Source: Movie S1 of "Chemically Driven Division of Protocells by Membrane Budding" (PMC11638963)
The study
The authors make cell-free protocell models, vesicles of a simple fatty-acid-like molecule (C10, 2-decen-1-yl-succinic acid), add the carbodiimide EDC as a chemical fuel, and test how the vesicles respond. EDC turns C10 into an oily anhydride, which water hydrolyses back to C10. There are no living cells.

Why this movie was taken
It is part of the first description of the response to fuel, at 23 mM EDC; other movies use less. The sample is 65 mM C10 multilamellar vesicles in MES buffer, pH 4.9. Confocal microscopy, single panel. The dye is Nile Red (2 µM), which is brighter in oily phases than in lipid bilayers. The colours look like an intensity scale (black and purple low, orange to white high), but this is not stated. The printed clock runs from 0.90 to 46.06 min; it probably counts from EDC addition, which is not stated. Scale bar 20 µm.

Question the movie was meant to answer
Do the shape, size, number and Nile Red brightness of the structures change over time after EDC is added, and if so how?

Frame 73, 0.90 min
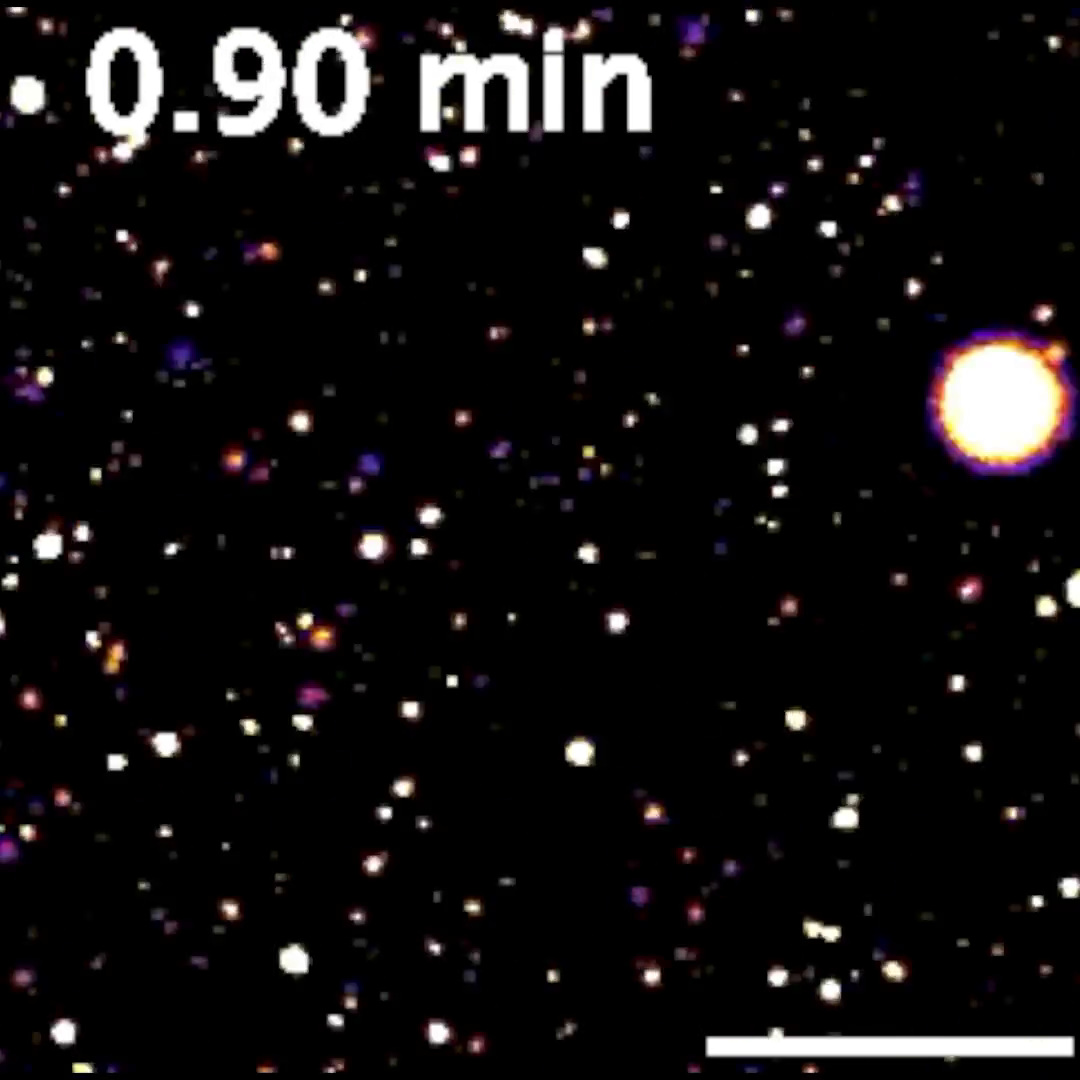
The system is a protocell model: C10, a single-tailed amphiphile with a succinic acid headgroup, packed into stacked bilayers as multilamellar vesicles. At pH 4.9 the headgroup is probably only partly ionised, and hydrogen bonding between neutral and charged acids would help the bilayers hold together. EDC activates one carboxyl and the neighbouring one closes on it, giving a cyclic anhydride. That molecule has lost its charged head, so it should behave as an oil, within the membrane or as a separate droplet, until water reopens it to C10. The amount of anhydride therefore depends on a race between fuelled formation and hydrolysis, and the experiment asks whether the assemblies follow that race.

At 0.90 min the C10 material is finely dispersed: numerous compact bodies, mostly about 1–2 µm or smaller, of widely varying Nile Red brightness, plus one sphere about 7 µm across. The sphere is filled with dye rather than rimmed, which rules out a simple hollow vesicle. It could be an anhydride-rich droplet or a densely layered vesicle; saturated signal hides its interior. The small bodies are too poorly resolved to classify, and some dim ones may simply lie out of focus. Without a pre-fuel frame, I cannot tell how much has already been converted.

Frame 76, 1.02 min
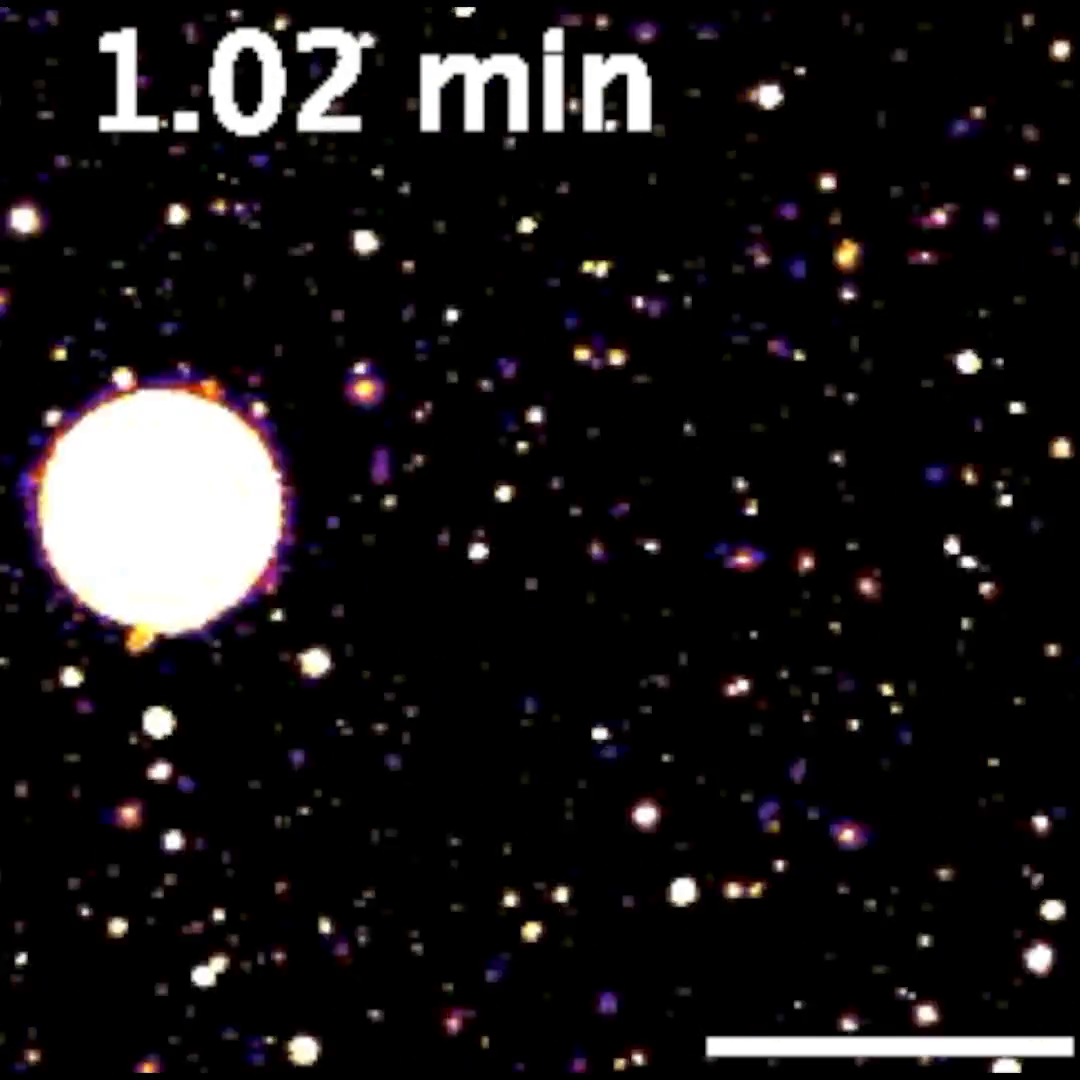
The suspension is still being carried through the imaged plane, so this 7 s interval shows a different sample of the same population rather than growth in place. The 7 µm sphere is gone, a sphere about 13 µm across now lies on the opposite side, and the small bodies cannot be matched between frames. If this were the same sphere, its volume would have risen about sixfold, equal to many hundreds of the 1–2 µm bodies, yet those remain similarly abundant. Residual flow after mixing in EDC probably brought it in.

The new sphere is filled with Nile Red up to a smooth, circular edge, as expected of a fluid oil rounded by interfacial tension, which makes an anhydride-rich droplet more likely. Saturation still cannot exclude a dense multilamellar vesicle. Several small bodies touch its rim; they may be adhering and could later fuse, or simply be passing close by, and no merger is visible.

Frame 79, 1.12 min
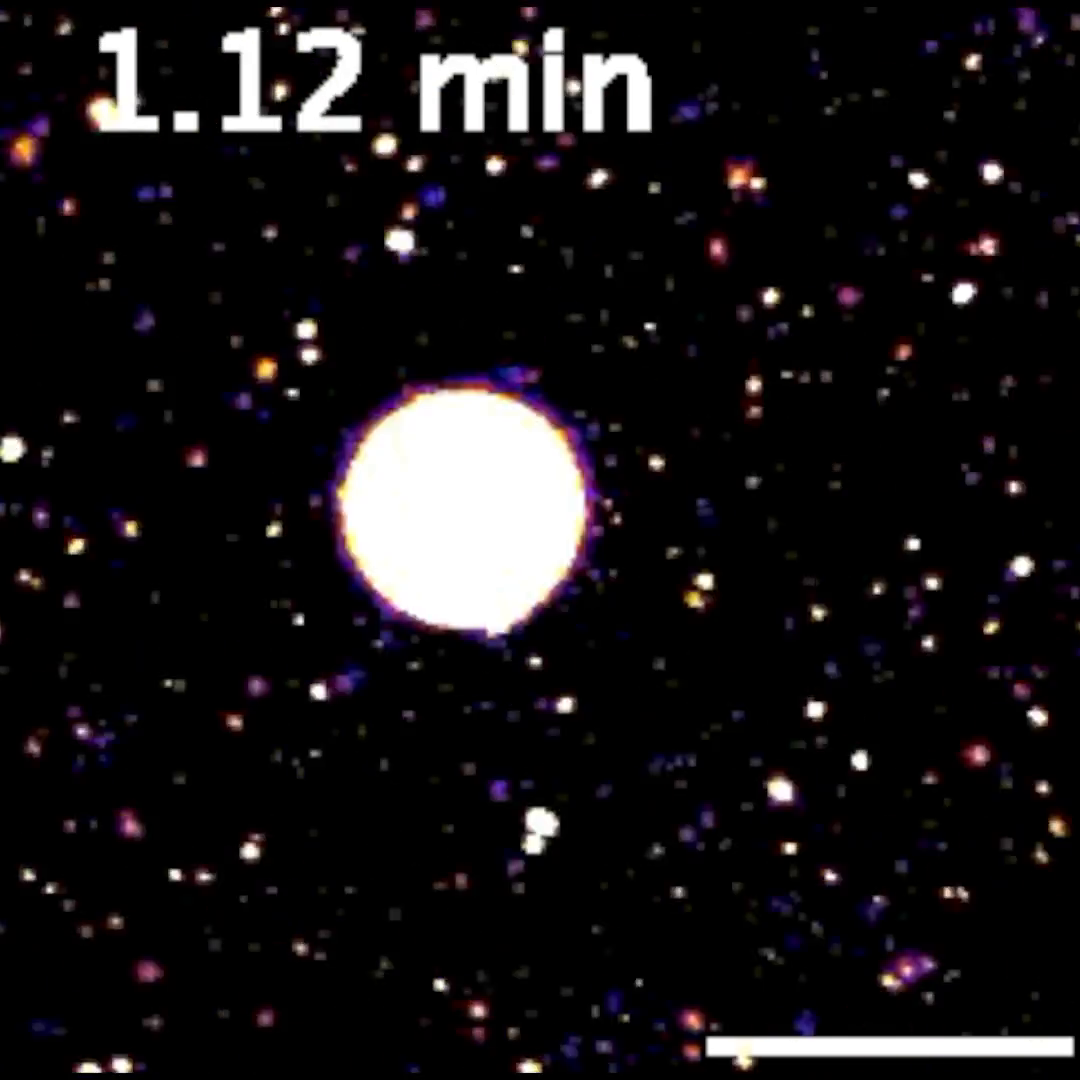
Flow is still carrying the C10 suspension, and the large sphere shows no sign of a chemical change in this 6 s. What is almost certainly the same sphere, still about 13 µm across, has moved some 16 µm further into the field. That is nearly 3 µm/s, far faster than Brownian motion could carry a body this big. Tracked back at that speed, it would have been outside the field at 0.90 min, which supports its having drifted in rather than grown from the 7 µm sphere.

Most of the bright bodies at its rim are gone, so they were probably passing neighbours rather than firmly attached. One still makes a bump on the edge, perhaps adhering or merely overlapping. Fusion of a few cannot be excluded: a 1 µm body would add only about 0.05% to the sphere's volume. The constant size rules out rapid growth here, but anhydride formation could continue unseen beneath the saturated Nile Red signal. The small bodies remain similarly abundant, with no clear sign of bulk coalescence.

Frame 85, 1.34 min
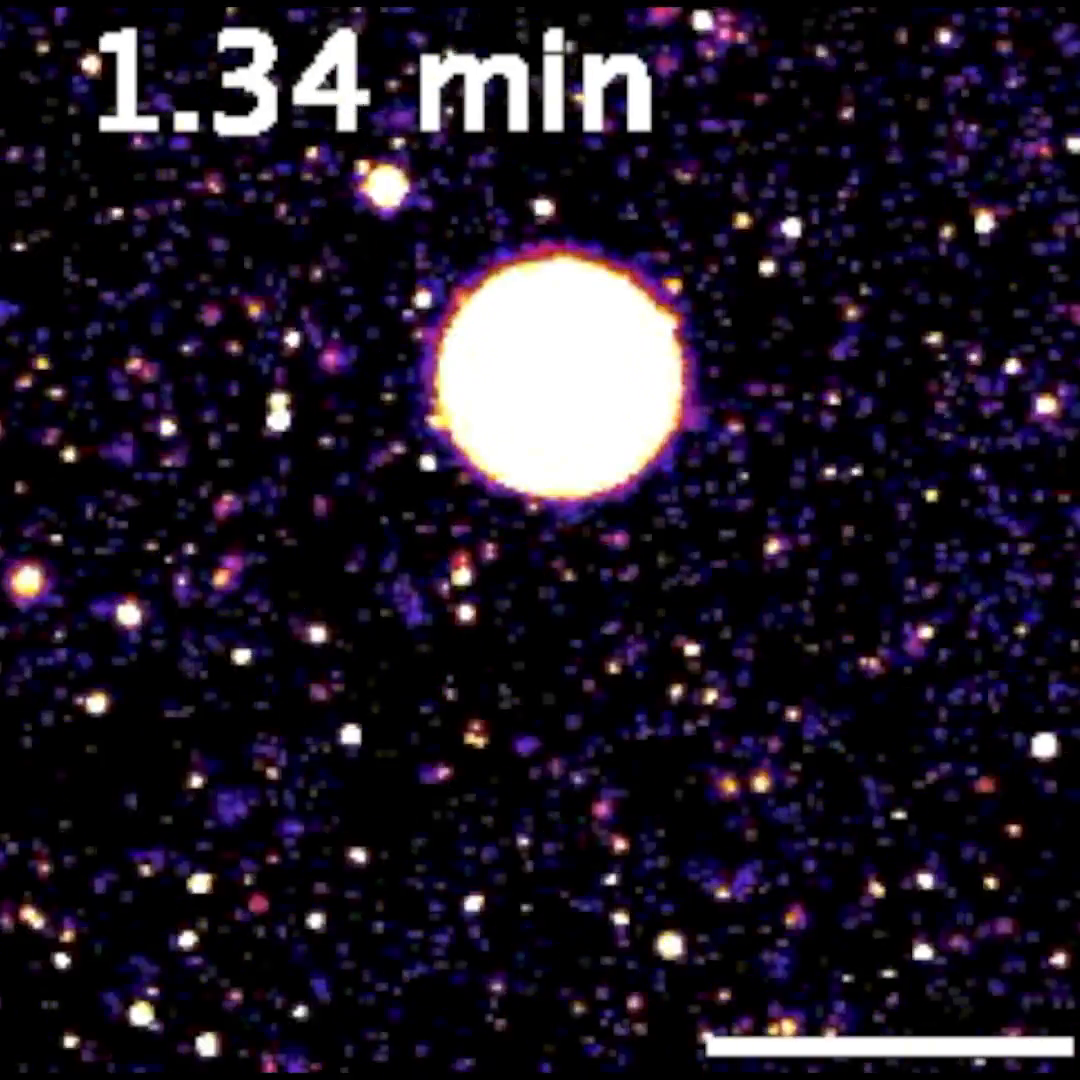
The large sphere holds its size while the drift carrying it slows and turns, so this interval still gives no clear sign of C10 conversion to anhydride changing its shape or volume. Its width stays about 13 µm over 13 s. It first moves about 5 µm at roughly 0.6 µm/s, then turns by nearly a right angle and covers about 8 µm at 1.6 µm/s. Because the drift is this unsteady, my earlier back-tracking at constant speed was weaker evidence for where the sphere came from.

The space between the small bodies has filled with faint, pixel-scale Nile Red signal. Many sub-resolution C10 assemblies, or dye in newly formed oil, could produce this. Its onset across the whole field within about 8 s, however, fits a change in detector gain, contrast or focus at least as well.

A 2 µm body next to the sphere is no longer there 5 s later. It may have passed by or merged; no merger is visible.

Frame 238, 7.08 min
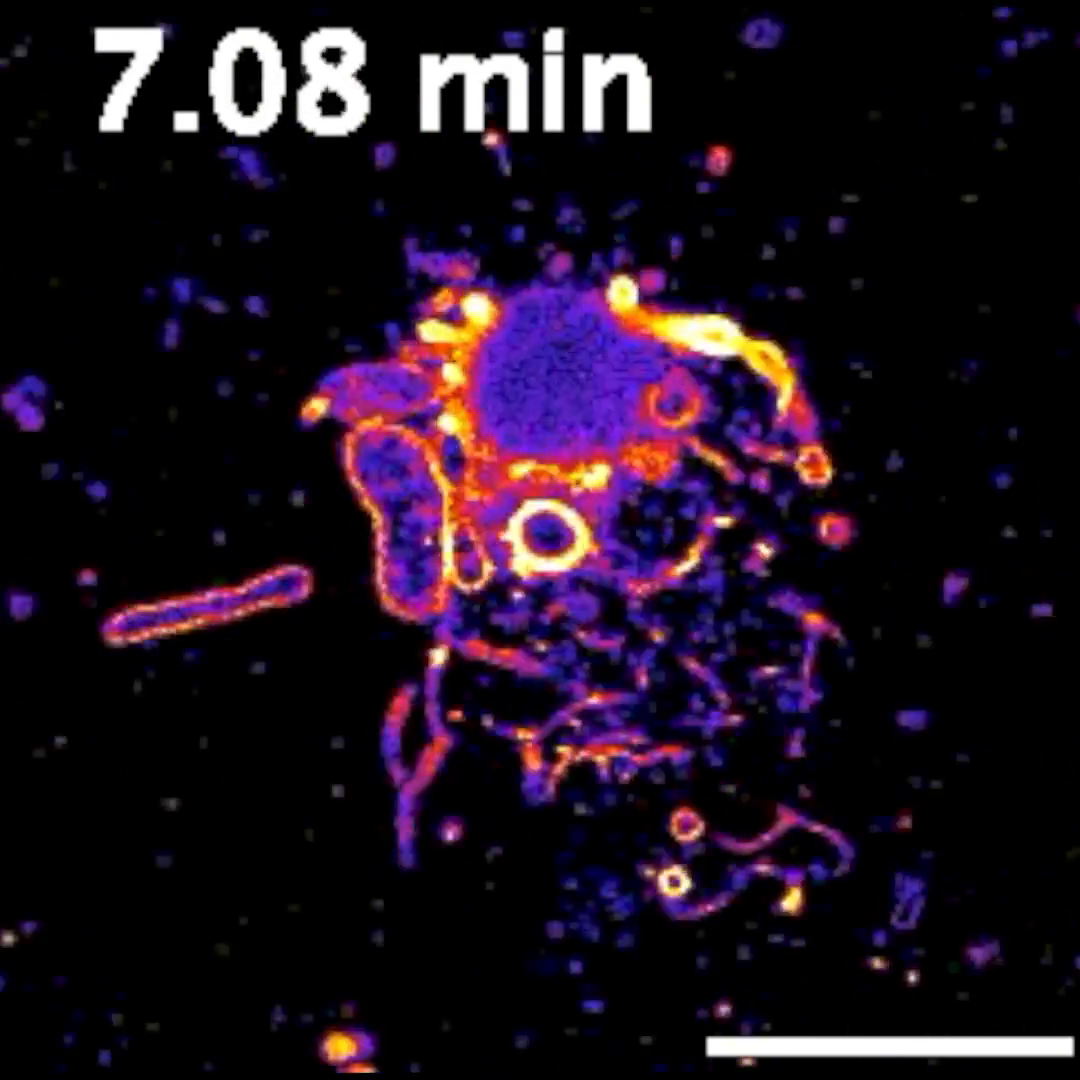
The oil droplet is losing its Nile Red signal while C10 membrane forms around it, as expected if EDC is running down and hydrolysis is returning anhydride to C10. A hydrated, partly charged C10 head would favour bilayers at the oil-water interface. The droplet falls out of saturation by about 3 min, dims smoothly through 3.26 min, and levels off by about 6.5 min. Nearby membranes stay bright, so bleaching alone cannot explain this; C10 probably makes the oil more polar, and dye moves into the membranes. A dense multilamellar vesicle now looks unlikely.

The droplet's apparent narrowing, from about 13.5 to 11.7 µm by 3.26 min, need not be lost volume. In the paper's wider-field movie of what appears to be the same sample (Movie S2), seven droplets narrow together, the smallest from about 5 to 2.5 µm, then regain width just as tubules appear across the field. A drifting, then corrected, focal plane would do this. Here too tubules appear abruptly at 3.36 min, some joined to the droplet by 3.50 min, and a dip to about 10 µm at 4.16 min recovers to 11 µm by 4.70 min. The small bodies that become scarce by 2.38 min may partly be out of focus.

Beside a saturated body at the droplet's edge, a thin-walled vesicle lengthens from about 5.5 to 9 µm between 5.82 and 6.26 min. Water uptake would explain such swelling, though tilting could contribute. By 7.08 min hollow vesicles and tubules crowd a dim core about 9–10 µm wide.

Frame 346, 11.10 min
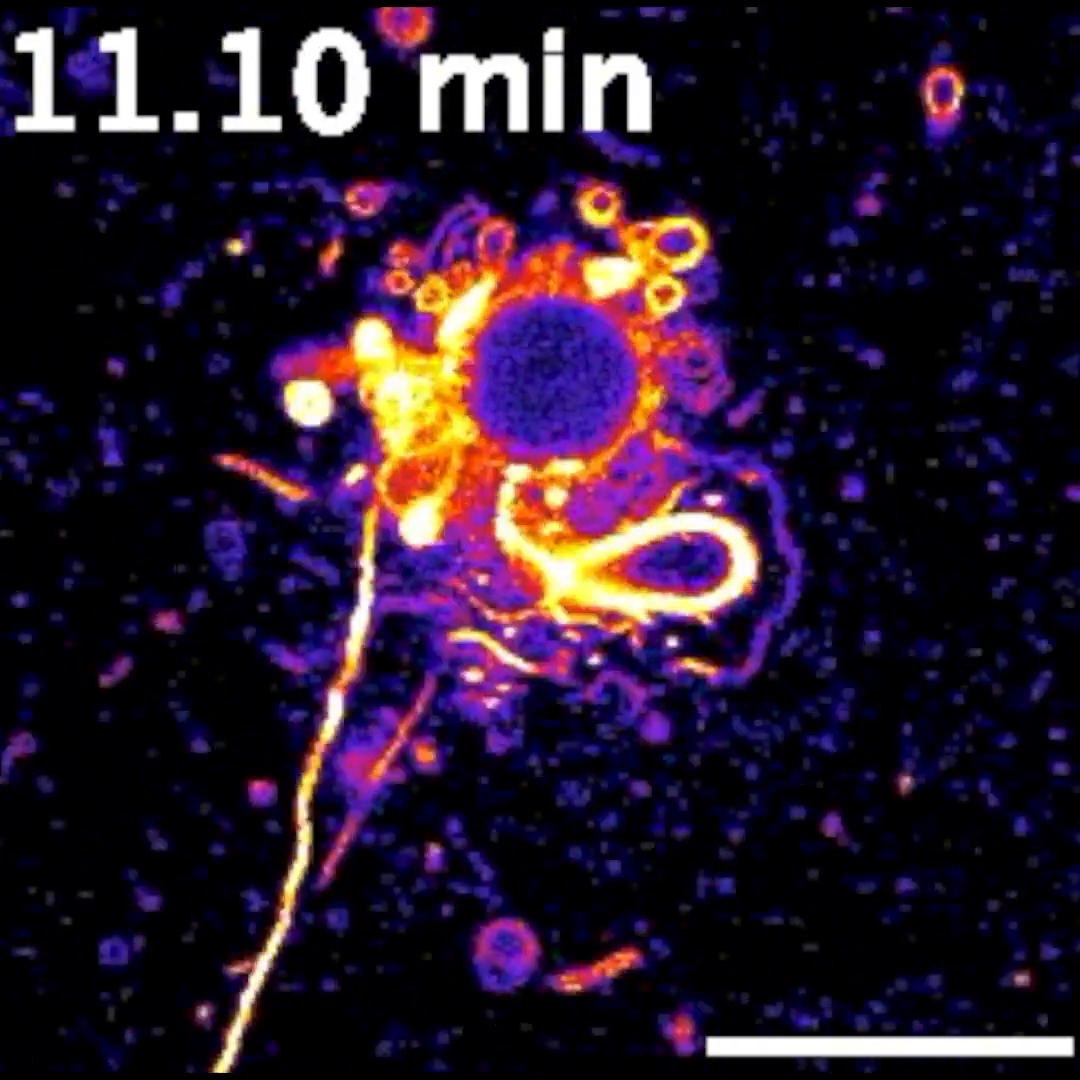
The system is now building membrane around a core that has stopped dimming. The core stays about 9 µm across while lamellar material packs into a thicker, brighter collar. C10 released by hydrolysis at the surface probably feeds stacked bilayers that take up water and bulge or extend as tubules, like the myelin figures of other amphiphiles. One tubule below the collar becomes traceable to the field edge by 9.76 min and spans at least 32 µm by 11.10 min; part of this could be its tilting into focus.

A thick-walled ring beside the collar turns into a long loop in under a minute. It widens from about 5 µm at 10.44 min to 7.5 µm at 10.74 min, becomes oval, and by 11.10 min is a teardrop joined to the collar through a tapering neck, with an unbroken thick wall in the successive frames. Swelling and stretching of one multilamellar vesicle would explain this, but so would a stout tube, first seen end-on, tilting into the plane. Fusion is not needed.

Growth without loss of core width suggests swelling lamellae, captured vesicles or supply from outside the plane. The core is now about as dim as some vesicle lumens, so it may have hydrated, and its width need not report how much oil remains.

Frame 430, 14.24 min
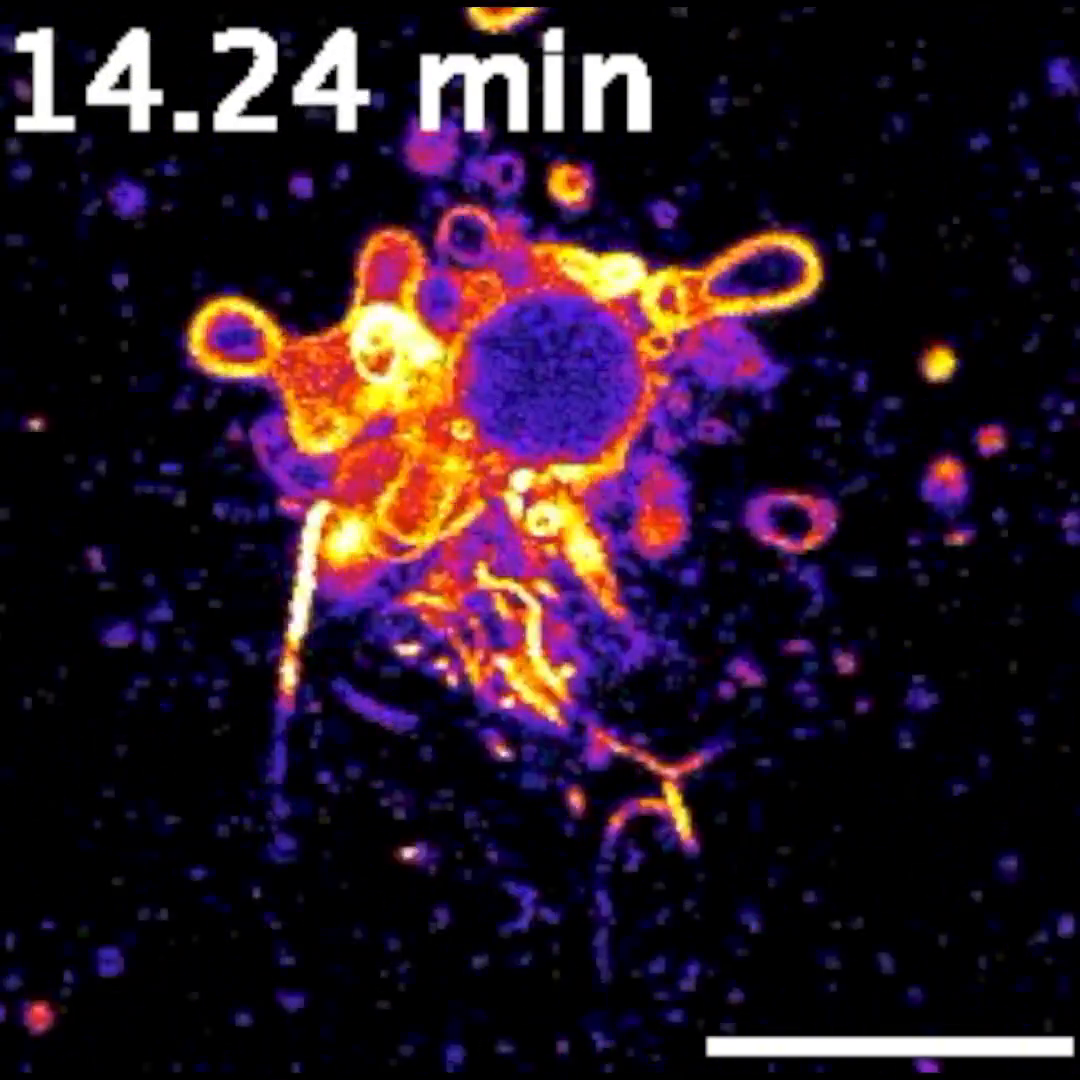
The C10 membranes are now reorganising quickly around a core that keeps its size. The teardrop loop comes apart from the collar between 11.20 and 11.32 min: its neck disappears while its thick-walled head stays in place as a separate ring about 5–6 µm across. Pinching off would explain this, but the neck may only have tilted out of focus. The ring then narrows, fades from 11.64 min and is almost gone by 12.10 min, more likely by leaving the plane than by dissolving. The collar also pushes out thinner-walled hollow bulbs: one elongates mainly by 11.64 min and persists, while another, about 5 µm wide, emerges around 13.6 min and sits on a neck by 14.24 min. Hydrating lamellae probably separate and swell into these bulbs.

The core widens slightly, from about 9 to nearly 10 µm, while staying dim. Water uptake would explain this, though a focus shift could too, so its size is a poor measure of remaining oil.

The long tubule fades from its far end, nearly vanishes at 13.66 min, then partly returns, so much of its apparent shortening is probably tilting out of focus. A three-armed thread below the collar may be a branched tubule or overlapping ones.

